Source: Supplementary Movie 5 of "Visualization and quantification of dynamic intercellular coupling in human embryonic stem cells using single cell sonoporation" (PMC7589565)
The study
The authors attach RGD-coated microbubbles to cultured human embryonic stem cells (line H9) and apply one short ultrasound pulse, intended to open a brief pore in the membrane of a bubble-bearing cell (sonoporation). They use this to study gap-junction communication between cells.

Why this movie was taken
It goes with the part of the study that measures several places within one colony. Several cells carried microbubbles; these were located in a bright-field image and are not marked in this movie. The medium contains propidium iodide (red), a dye that intact membranes exclude and that fluoresces when bound to nucleic acids inside cells; it is typically much brighter in the nucleus than in the cytoplasm. Single panel, wide-field fluorescence, 20x objective, 512 x 512 pixels. The pulse settings given for the study are about 8 µs at 0.4 MPa. No clock, scale bar or pulse mark is visible in the frames supplied; the frame interval is not stated. Many frames appear to be duplicates (about 61 distinct of 122).

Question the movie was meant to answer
Where in the colony does propidium iodide signal appear, when, and how does it change over time at different places?

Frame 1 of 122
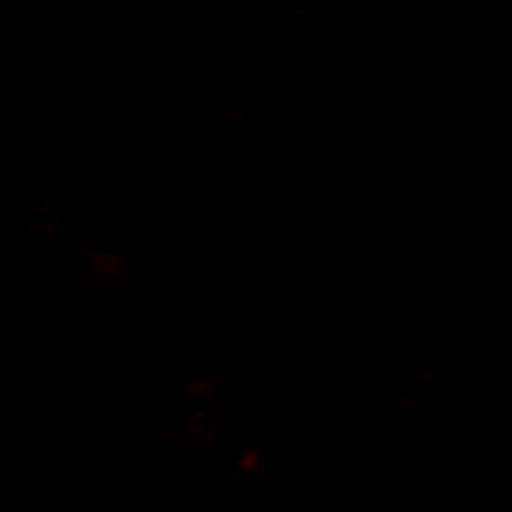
Human embryonic stem cells grow as tightly packed colonies in which E-cadherin holds neighbours together and connexin channels, mainly connexin 43 with connexin 45 [PMC8773696], join their cytoplasms, letting ions and molecules up to roughly 1 kDa pass from cell to cell. Each cell's plasma membrane keeps out propidium iodide, a doubly charged dye that gains fluorescence when it binds RNA or DNA. Here the RGD coating ties microbubbles to integrins on certain cells, so an ultrasound pulse should make a bubble push and shear the membrane beneath it and open a pore. Dye entry then reports where the barrier failed, and the time course of its rise should indicate whether the pore reseals. Propidium is small enough that some spread through gap junctions is conceivable, but nucleic acid binding would hold most of it in the cell it entered.

Most cells are probably excluding the dye at this moment, but darkness is weak evidence: the dye-containing medium reads exactly zero, so a background seems to have been removed, and cells already dead and steadily stained could have been removed with it. A few scattered sites carry weak signal, the strongest a compact spot near the field's lower edge. These are probably dying or previously damaged cells, or dye-binding debris; with no pulse mark, very early entry cannot be excluded.

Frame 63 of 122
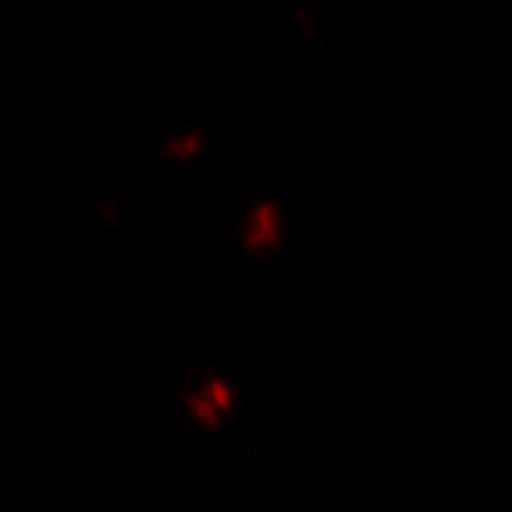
Several separate places in the colony have now lost their barrier to propidium iodide, all within a single frame step: frame 62 is still empty, so the ultrasound pulse most likely fell between frames 62 and 63 and bubbles opened the membranes beneath them. Strong new signal fills one central site, one site above and to its left, and a close pair low in the field, with weaker signal elsewhere. The tissue between these sites stays dark, which fits local poration better than dye spreading across the colony. Entry at the sites is simultaneous at this frame rate.

The dye-positive areas are irregular and uneven, so propidium may be binding cytoplasmic RNA as well as nuclear DNA. In another movie of this study, similar first patches surround small dark dots that look like bubbles. The lower pair could be two porated neighbours, one cell with dye passing to another through gap junctions, or two regions of one cell.

The sites stained at the start declined gradually and all reached zero together just before the pulse. That is what subtracting a late pre-pulse image would produce, so those cells need not have lost their dye; only a slow drift, perhaps bleaching or focus, is implied. Their decline argues against early pulse-driven entry.

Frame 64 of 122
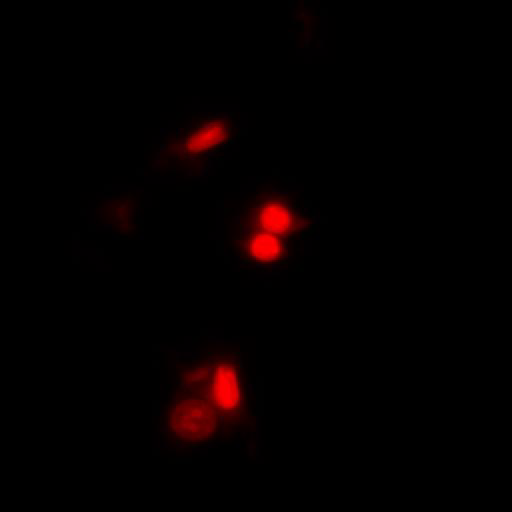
Propidium iodide has now loaded the nuclei of the affected cells. The irregular patches of the previous frame were probably dye bound mostly to cytoplasmic RNA near the entry sites; the strongest signal now fills smooth, sharply bounded round or elongated bodies, as expected when dye reaches the nucleus and binds DNA. At the upper-left site the nucleus lies beside the earlier patch, which persists only as a faint tail. The switch within one frame step suggests wide pores close to the nuclei; in another movie of this study porated nuclei likewise fill within one to a few frames of the first cytoplasmic patch, so no break in recording is needed to explain it.

The central site contains two adjoining nuclei, so probably two cells, and the lower pair also resolves into two, making two regions of one cell unlikely. The lower-left nucleus is larger, dimmer and textured, consistent with less dye, from a smaller pore or perhaps through a neighbour. The central nuclei look saturated, hiding their true uptake. Surrounding tissue remains dark, so there is still no wide spread. Strong loading alone cannot separate resealing from death.

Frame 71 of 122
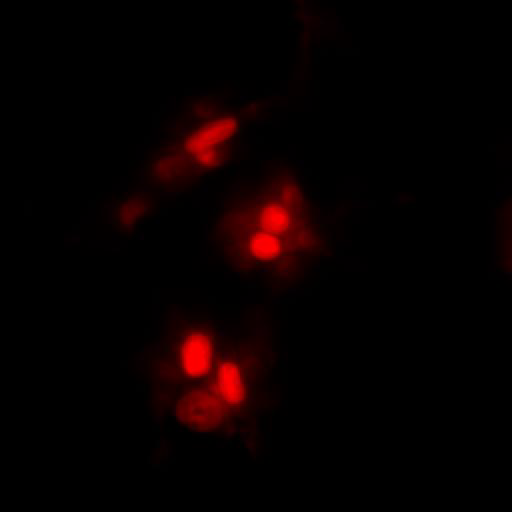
A third cell in the lower group has now loaded its nucleus with propidium. The dye first appeared as a weak streak at the end nearest the two stained neighbours, then filled a bright oval away from them, within about four frames and by frame 68. This directional filling suggests dye bound the nearest DNA first and advanced as those sites filled. The source was probably a pore on that side, since nuclei of cells porated at the pulse fill as advancing crescents in another movie of this study; supply through gap junctions remains possible but is harder to square with such speed and with a nucleus brighter than its lower-left neighbour.

At the upper-left site, dye extended along the elongated nucleus, then marked a second body beneath it and fainter patches beyond. Lobed, dim signal also spread around the central nuclei, too structured for glare alone: cytoplasmic RNA binding, or small amounts reaching adjacent cells. Far from these sites, weak dye signal appeared at the field's right edge from about frame 68, after the first sites and with no bright source in view; its source may lie outside the field. Tissue in between stays mostly dark.

The two older lower nuclei shifted toward the colony interior by up to about a quarter of a nuclear length while the central ones held position, perhaps from local contraction after wounding.

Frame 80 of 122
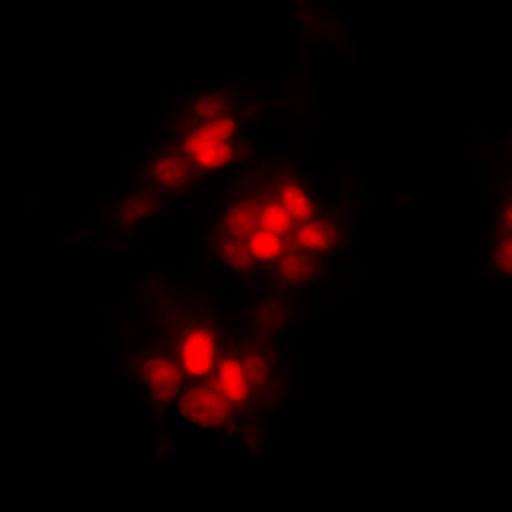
Propidium is now accumulating in the immediate neighbours of the first loaded cells, so each site has become a small cluster of stained nuclei. Around the two bright central nuclei, the lobed dim signal has gradually resolved into about five separate nuclei, which shows it was the start of neighbour loading more than cytoplasmic RNA in the original cells. The lower group gains a nucleus on either side, and a faint one emerges between the central and lower groups. The upper-left site fills the nucleus beneath the elongated one, and two fainter nuclei resolve, one above it and one along the chain. At the field's right edge two nuclei have also emerged, whose source is not in view.

The neighbours need ten or more frames to brighten, against one to four for the first cells. This graded, neighbour-by-neighbour rise makes gap-junction transfer more likely than the first notes allowed: once the first cells' binding sites fill, free dye could pass on. The central group's right-hand nucleus is brightest on its inner side, consistent with supply from there. Slow entry through smaller pores, or connexin or pannexin hemichannels opened by wound signals, would look similar. The continuing rise suggests dye is still entering somewhere, although clipping hides any loss from the brightest nuclei.

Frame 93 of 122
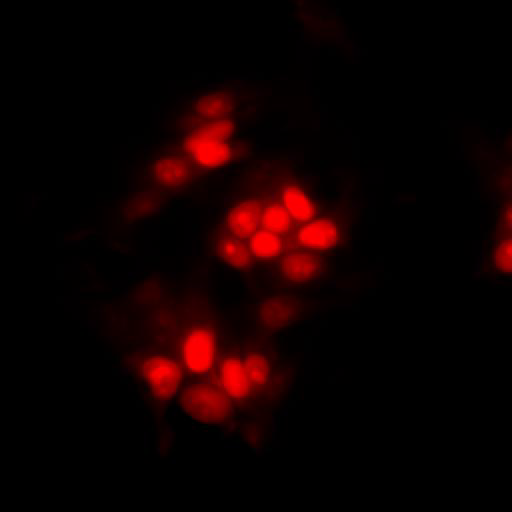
Propidium is still spreading outward, and the first ring of neighbours is catching up with the cells that loaded first. Around the central pair, the surrounding nuclei brighten steadily without any abrupt step, and the right-hand one has filled from its inner side to its outer edge, as expected if dye comes from the pair. A second tier is now joining: the nucleus between the central and lower groups sharpens, and faint patches appear above the lower group. The group at the field's right edge also gains signal.

The upper-left elongated nucleus is nearly constant, dimming only slightly while the one beneath it brightens until it clips. A loss this small could be photobleaching or a slight change in position, so it is weak evidence either for dye passing on or for resealing. The outermost stained body of that chain keeps its brightness but has moved closer to the nuclei beside it, so the cells there, like those of the lower group, seem to be drawn inward.

Bright spots inside several neighbour nuclei are probably RNA-rich nucleoli. Gap-junction transfer remains plausible, but delayed leakage through each neighbour's own membrane is not excluded.

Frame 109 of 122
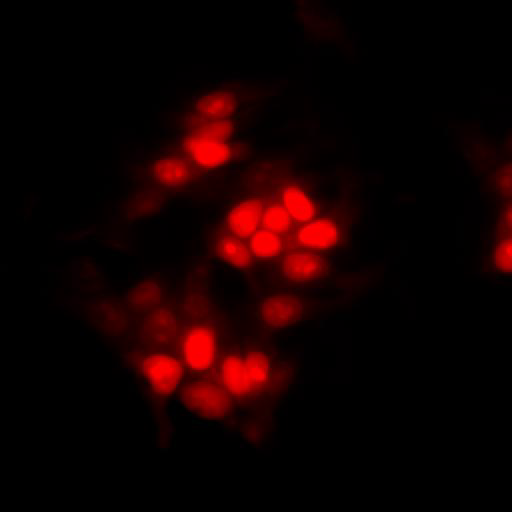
Propidium is now reaching the second tier of cells, slowly and without any abrupt step, while loading of the first ring slows. Above the lower group, the faint patches have become at least three dim nuclei, some with brighter internal spots that are probably nucleoli. The nucleus between the central and lower groups keeps brightening at its earlier pace, and another nucleus emerges at the right edge. By contrast, the dimmer first-ring nuclei beside the central pair rise at less than half their earlier rate although they are not clipped, so their binding sites may be filling or the free dye feeding them may be falling.

Later, weaker loading farther out fits relay through gap junctions, but the gradient is imperfect: the cell directly above the brightest lower nucleus stays fainter than some cells farther away. Uneven coupling could explain this, as could each cell leaking through its own membrane.

The upper-left elongated nucleus changes little, and the outermost body of its chain holds its brightness, so neither shows a clear net loss of dye.

The lower nuclei creep toward the central group and the right-hand pair now overlap, extending the earlier shift and consistent with slow local contraction.

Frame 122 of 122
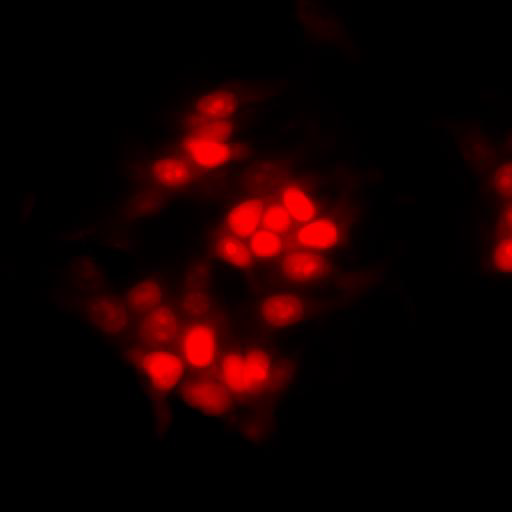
Propidium keeps accumulating in the second tier at the movie's end with no sign of a plateau there, while the first ring has almost levelled off. The dim nuclei above the lower group brighten at a steady or slightly rising pace and most show clearer internal spots, probably nucleoli. The faint round nucleus directly above the brightest lower one, and two at the group's outer left side, continue to fill, so these cells are loading late rather than excluding the dye. The upper nucleus at the right edge also rises. In contrast, the unclipped first-ring nuclei beside the central pair now barely gain, as expected if their binding is nearing balance with the supply.

Such late, graded loading still favours relay through gap junctions, but slow leakage through each cell's own membrane would look much the same without a coupling blocker. Either way, dye is still reaching the outer cells. The central nuclei remain too saturated to show whether their pores resealed.

The lower nuclei and the faint cell extensions beneath them shift further toward the colony interior, while the central group holds position. This supports local contraction, perhaps by actomyosin after wounding, over drift of the whole field.

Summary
In an embryonic stem cell colony, intact membranes exclude propidium, and connexin channels can pass small molecules between cells. A bubble driven by ultrasound should tear the membrane beneath it, so dye enters and fluoresces on RNA and DNA. Times are frame numbers, because the interval is unknown. Weak early signals decline to exactly zero by about frame 60, as if a late pre-pulse image had been subtracted, so cells stained beforehand may be hidden. At frame 63 dye had entered cells at several separate sites at once, so the pulse probably fell between frames 62 and 63. At frame 64 two central nuclei, one upper-left nucleus and two lower nuclei were loaded; a third lower nucleus filled by frame 68. By frame 80 the immediate neighbours had stained around each site, and two nuclei had appeared at the right edge. A second tier, first faint around frame 80, loaded gradually to frame 122 while the first ring slowed almost to a plateau. This fits local poration followed by gap-junction relay, the authors' own interpretation, but slow leakage through each cell's own membrane would look similar. Clipping hides whether the brightest cells resealed.

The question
The movie answers this partly. It shows clearly where signal appears and in what order: separate first sites (frames 63 and 64), immediate neighbours (mostly frames 68 to 93), then a second tier (from about frame 80 to the end). First nuclei fill within one to four frames and several clip; neighbours need ten or more, and outer cells are still rising at the end. At the upper-left site the elongated nucleus stays nearly constant, dimming by no more than about a tenth after frame 80, as the one beneath brightens. Right-edge cells, dark at frame 64, are faint by about frame 68 and resolve into nuclei by frame 80 with no visible source, which may lie outside the field. The movie does not establish real times, which cells carried bubbles, or the dye's route; the first sites enter together at this frame rate.

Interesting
The lower nuclei moved inward between frames 64 and 122, the lower-right one by nearly half its length, and the large one flattened, mostly by frame 80. The outermost body of the upper-left chain also moved toward its neighbours, while the central pair stayed almost still. Cells there may be contracting through actomyosin after wounding, or retracting as they die. I am confident of the movement, not the cause. Blebbistatin, with live actin and viability markers, would test this.

Unclipped first-ring nuclei beside the central pair slow about tenfold in their rate of rise between frames 80 to 93 and 109 to 122, whereas several second-tier nuclei hold or increase theirs. The ring may be filling its binding sites and passing dye on, or its supply may be closing as pores reseal while outer cells leak independently. The difference in rate is clear; its cause is not. Adding a second impermeant dye late, with a bleaching control and a gap-junction blocker, would separate these.

The central pair's nuclei are smaller and rounder than most neighbouring nuclei. They could be recently divided sisters, or nuclei condensing in dying cells. The size difference is fairly clear, though clipping affects edges; its cause is a guess. A histone reporter imaged before the pulse, plus later viability staining, would distinguish them.

